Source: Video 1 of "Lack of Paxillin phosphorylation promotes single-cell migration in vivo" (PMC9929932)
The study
The authors transplant zebrafish melanoma (ZMEL) cells into the hindbrain ventricle of 2-day-old zebrafish larvae, from where they spread to other tissues. They image single cells in the skin of living larvae to study focal adhesions, the structures that link a cell to the extracellular matrix, and compare them with those of cells in culture.

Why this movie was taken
It is part of setting up the live imaging system, before any Paxillin mutant is tested. It shows a ZMEL cell in the skin of a live, anaesthetised larva, dorsal view. The cell co-expresses zebrafish Paxillin-EGFP (green, a core focal adhesion protein) and Lifeact-mScarlet (magenta, labels actin). The paper does not say what the other green areas around the cell are. Single panel; each frame is a maximum intensity projection of a confocal Z-stack (spinning disc). Images were taken every 30 s for 30 min; 60 frames, no printed clock. Scale bar 10 µm.

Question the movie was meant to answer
How are Paxillin and actin distributed in a melanoma cell in living skin, relative to each other and over time?

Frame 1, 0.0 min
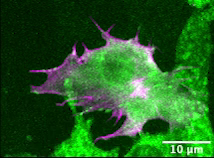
A zebrafish melanoma cell is spread in the skin of a living larva, gripping its surroundings while its actin cytoskeleton shapes the edge. In cultured cells, integrins bind matrix outside and recruit Paxillin and other adaptors inside, linking matrix to actin; Paxillin exchanges between these adhesions and a cytosolic pool, and adhesions must assemble and dissolve for the cell to move. The movie asks whether this arrangement holds in tissue, where matrix is softer and surrounds the cell in three dimensions.

At this moment the cell is polygonal and many-pointed. Lifeact concentrates in the cortex, in thin filopodia-like spikes and in a flat lamella extending away from the cell body, where Paxillin is sparse except for a spot at the lower tip. Most Paxillin is diffuse through the thick cell body, around a dimmer oval that is probably the nucleus. Short Paxillin-rich streaks line the concave margin beneath the lamella and are candidate adhesions. A central patch is very rich in Lifeact but holds hardly more Paxillin than the cytoplasm around it, so it is probably a dense actin assembly rather than a large adhesion. Concave edges between anchored-looking tips suggest tension, but one frame cannot separate advancing protrusions from retraction fibres. The adjacent Paxillin-EGFP-like signal, with little Lifeact, comes from unidentified structures, so overlap there is ambiguous.

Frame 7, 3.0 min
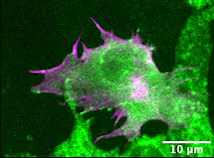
The cell holds its position and remodels its edge: actin protrusions turn over within minutes while the overall footprint stays put. On the side away from the neighbouring structures, one Lifeact-rich spike lengthens by several micrometres, so it is a growing protrusion rather than a passive retraction fibre, probably driven by actin polymerisation at its tip. Nearby, a side branch of the longest spike shrinks to a stub, while that spike's shaft thickens. Lifeact also fades along the lower tapering arm and at its base, though the arm keeps its length, suggesting that local actin thins without the tip letting go.

Paxillin behaves differently. Streaks along the concave margin persist and extend inward, and small Paxillin spots remain at the lower lamella tip, consistent with adhesions that outlast individual spikes; most Paxillin is still diffuse. The central actin-rich patch changes outline but neither disperses nor travels, so it is a maintained assembly, its function unclear.

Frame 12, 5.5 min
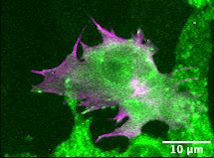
The cell keeps its footprint while actin is redistributed between structures and new Paxillin points form. The central Lifeact-rich patch enlarges until about 4 min, then shrinks and pinches into two unequal lobes. My earlier reading of it as a maintained assembly was therefore too strong: it is partly disassembling, or partly changing shape in depth, which a projection cannot separate.

At the edge, the separate spikes beside the lower arm merge into a small Lifeact-rich web, and a new spike then grows out sideways. Branched actin filling between bundles could do this, but that is a guess. A Paxillin streak appears in this web from about 4 min, minutes after its actin. The longest free-side spike, which had kept its length, puts out a faint tip 1–2 µm further late in the interval as its base broadens, and a Paxillin spot brightens on its shaft from about 4 min. Lifeact returns to the base of the lower arm while its tip stays put, so the earlier thinning was reversible.

The Paxillin row along the concave margin persists through this turnover, but its inner spots slide inward by roughly 0.5–0.8 µm. Sliding with the actin would suit weakly held or pulled adhesions, though neither anchorage nor force is measured.

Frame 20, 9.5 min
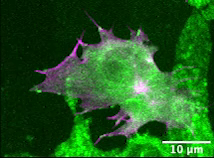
The cell stays in place while its candidate adhesions are redistributed, some strengthening on protrusions and others fading. The Paxillin spot where the long spike leaves its broad base persists and slides inward with the base, becoming more distinct as Lifeact there fades. A short Paxillin streak also strengthens in the neighbouring protrusion, and Paxillin becomes clearer along the thin lower arm as its Lifeact weakens, although thinning actin also makes Paxillin easier to see. The web beside the arm holds a Paxillin streak that peaks around 6–8 min. Meanwhile the Paxillin row along the concave margin loses about half its contrast from about 7 min, even as the actin bundle there lengthens by 1–2 µm toward the adjacent structure. Adhesions there are probably dissolving while the edge stays.

The central patch's lobes rejoin, it sends a Lifeact-rich spike toward the probable nucleus from about 6.5 to 8 min, then rounds up by 9 min. It is therefore a dynamic actin assembly that reshapes within a minute or two, perhaps a protrusion seen end-on or a cluster of podosome-like actin, though no Paxillin ring surrounds it.

At the edge, the web resolves into separate spikes. The free-side spike beside the small gap stays joined to its neighbouring branch, leaving the gap enclosed but open; its tip draws back and a side branch starts at the junction by about 9 min. The outer lamella spike retracts by more than 1 µm.

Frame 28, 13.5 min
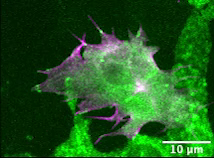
The cell builds new actin protrusions while the Paxillin row along the concave margin largely dissolves, so Lifeact-rich edges and candidate adhesions again change on different schedules. The margin's inner Paxillin spots fade to near background by about 13.5 min, leaving a weaker streak at the outer end, and the web's streak fades too. Beside the lower arm, one spike grows by about 4 µm, mostly from 11 min onward. Over the same period, a Lifeact-rich cable curves around the inner end of the concave margin and joins that spike. Actin can therefore bundle here without local Paxillin enrichment; myosin tension may shape such an arc, but no force is measured.

On the free side, the branch beside the shortening gap spike grows by about 2 µm, mostly from 10.5 to 12 min, as the gap narrows; a Paxillin spot appears near the fork at 13.5 min. A diffuse actin patch also appears in the cortex between the probable nucleus and the edge. The long spike shortens slightly while its basal Paxillin spot slides inward by about 0.7 µm. A second Paxillin spot joins the first at the lower lamella tip as Lifeact in the lamella dims.

Paxillin along the lower arm fades again, so that enrichment was transient rather than steadily maturing. The central patch becomes smaller and more angular without dispersing.

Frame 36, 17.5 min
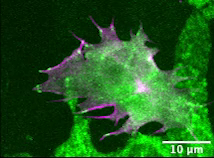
The cell is consolidating several protrusions, with Paxillin collecting where actin bundles converge. On the free side, a stub beside the long spike grows by about 2 µm while the base fills into a small actin web between them. Paxillin spots now mark both spike bases, and the nearby cortical actin patch fades, although this does not show that its actin was reused. The older spike beside the small gap withdraws completely by about 16 min, while the branch that arose at its base persists with Paxillin spots beside the junction. The cell thus replaces one protrusion with another from the same point.

Along the lamella, Lifeact sharpens into an edge cable, and two Paxillin spots strengthen near its outer end from about 14 to 16 min. The concave-margin arc also brightens, with Paxillin strengthening again at its outer end from 17 min. Cables joining candidate adhesions suit contractile bundling, but tension remains a guess. Below the lamella, a thin spike lengthens by about 3 µm.

After a brief Lifeact surge at its base at 14 min, the lower arm regains a Paxillin spot from 16 min as its tip draws back by 1–1.5 µm. Paxillin enrichment there therefore recurs, and does not guarantee a fixed tip. The central patch stays in place with little change in size.

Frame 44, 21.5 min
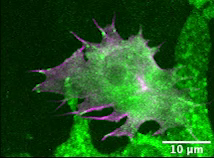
The cell pushes some actin spikes out beyond Paxillin-rich points that stay almost still, so candidate adhesions sit along the shafts rather than at the growing tips. The concave-margin bundle grows outward by 3–4 µm, mostly between 18 and 19.5 min. The spike at the lamella's outer free-side corner adds about 2 µm from around 19 min, so a Paxillin spot that lay just behind its tip is left on the shaft. Tip polymerisation from an anchored shaft would produce this, though anchorage is inferred; spreading fibroblasts also form integrin adhesions along filopodial shafts [PMC4167701]. The long free-side spike behaves differently: its tip draws back and its Paxillin spot slides inward by about 0.6 µm, as if pulled along with the actin.

Elsewhere, actin is rearranged. Inside the concave margin, Lifeact fades from the arc's inner bend as the web beside it fills, absorbs a stub by about 20 min and gains a cable along its outer edge; the enclosed gap narrows. The arc's two limbs stay bright, so only its bend was temporary. The cortical Lifeact spot facing the neighbouring structure dims while a spike emerges nearby, without showing that actin moved between them.

The lower arm's base broadens while its tip nearly holds and its Paxillin spot stays at the same place. The central patch narrows into a wedge toward the probable nucleus, still in place.

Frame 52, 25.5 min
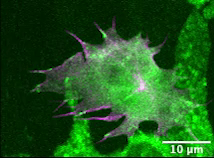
The cell's footprint still holds while its grip points and actin cables are reorganised. Where the lamella meets the cell body on the free side, the Lifeact bridge between the spike and the edge cable thins and breaks by about 22.5 min, opening a small enclosed gap into a cleft. By 25.5 min the spike's actin runs inward along the cleft, the spike is about 1 µm longer and the edge cable is dimmer. The Paxillin spot at the spike's base flares at 22.5 min and then dims, perhaps because that adhesion weakened as the bundle was rerouted.

The lower arm shows a clearer relation: Paxillin brightens around 22–23.5 min and stays bright in the same place, while the tip stops retracting and extends by about 1 µm from 24 min. An adhesion supporting outgrowth would fit, but one event cannot establish cause.

On the free side, two spikes draw back slightly and the Paxillin streak on the long one keeps sliding inward, while Paxillin at the lamella tips stays put. Fixed and sliding points therefore coexist in one cell. A spike facing the neighbouring structure lengthens. A faint Lifeact line briefly runs from the central patch past the probable nucleus at 22–22.5 min and again around 24.5 min. The patch broadens slightly from 24 min and sends out a thin arm by 25.5 min, with a faint Paxillin-rich streak beyond it.

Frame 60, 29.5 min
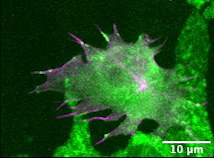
The cell assembles a long internal actin cable while its edge keeps remodelling within the same footprint. From 26 min, the faint earlier trace strengthens into a Lifeact-rich line from the central patch past the probable nucleus toward the free side. It persists to 29.5 min, spanning about 8 µm, while the patch's near end sharpens. The patch could be organising a contractile bundle or perinuclear actin cable, or lie on a surface fold; projection cannot decide. The faint Paxillin streak on its other side fades, so it was not a lasting adhesion.

On the free side, spikes retract by about 1 µm. Paxillin extends along the long spike's shaft as a roughly 2 µm streak, consistent with adhesion growth under pull, though force is unmeasured. The spike beside the cleft regains Paxillin on its shaft from about 26.5 min, so the earlier dimming was local and reversible. The lower arm instead adds about 1 µm by 27 min beyond a Paxillin spot that does not move, and the lower lamella tip also pokes out past its two spots. Toward the neighbouring structure, two spikes lengthen.

Over 30 min, Paxillin remains largely diffuse, with discrete points on protrusion shafts and bases, while Lifeact fills edges and tips. Some points hold their place for over 10 min, one slides inward and others dissolve.

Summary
The melanoma cell keeps its position in living skin while continually rebuilding its edge. In cultured cells, Paxillin joins integrin adhesions that link matrix to actin. Here most Paxillin stays diffuse in the thick cell body, while Lifeact marks spikes, edge cables and the lamella. By 5.5 min the cell has extended new spikes, and Paxillin has appeared on the long free-side spike and in the web beside the lower arm. The Paxillin row along the concave margin first slides inward, then its inner spots dissolve between about 7 and 13.5 min as an actin arc forms there. The arc's bend fades by 21.5 min but its limbs remain, and spikes grow outward past Paxillin points that stay still. On the long free-side spike, a Paxillin spot slides inward by about 2.6 µm between 6 and 26 min, roughly 0.1 µm per minute, and becomes a streak of about 2 µm as the spike retracts. A central actin patch, without clear Paxillin enrichment, shrinks, reshapes and, from 26 min, connects to a long internal cable. Candidate adhesions therefore differ: some dissolve within minutes, one slides, and others last more than 10 min, all without net migration.

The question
The movie answers this partly. Paxillin is mainly cytoplasmic, with small spots and streaks on the shafts and bases of actin protrusions; Lifeact extends beyond them to the tips and along the edges. The frames at 13.5, 21.5 and 29.5 min show this best on the free-side spikes and lamella corners. Over time, actin spikes lengthen, branch, merge and withdraw. Paxillin points at the lamella tips and, from about 17 min, on the lower arm hold their place while tips advance or retreat; the concave-margin row shows that actin edges can also outlast their Paxillin. Paxillin near the neighbouring structures cannot be assigned confidently, and projection hides depth. One cell, without an integrin or matrix label, cannot prove that the points are adhesions or give reliable lifetimes.

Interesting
1. The central actin patch splits, rejoins, shrinks to about a third of its peak bright area by 13.5 min and later connects to a cable about 8 µm long (5.5–29.5 min). It could be a contractile hub, a podosome-like cluster or a surface fold; the lack of clear Paxillin enrichment argues against a large adhesion. The dynamics are clear, the identity uncertain. Unprojected stacks with cortactin and myosin reporters would help separate these.

2. Paxillin appears on the lower arm at about 16 min and, from 17 min, stays within a fraction of a micrometre to the end, while the tip beyond it first withdraws and then, from 24 min, extends by about 2 µm. The Paxillin point on the long free-side spike slides inward instead. Firm and slipping grips may thus coexist, with the fixed one acting as a base for new outgrowth. In cultured fibroblasts, integrin adhesions that hold Paxillin poorly slide inward rapidly, in step with actin flow [PMC8007706], but slip is not measured here. The positions are clear, the mechanism uncertain. Tracking many points with a matrix label, with and without myosin inhibition, would test this.

3. Thin spikes extend over or into the neighbouring Paxillin-EGFP-like structures, and one lengthens by 29.5 min. They could be probing or gripping adjacent cells. Overlap is moderately certain, contact is not. Hosts with a differently coloured membrane label, imaged in 3D, would show whether they touch, and laser-cutting a spike would test for tension.

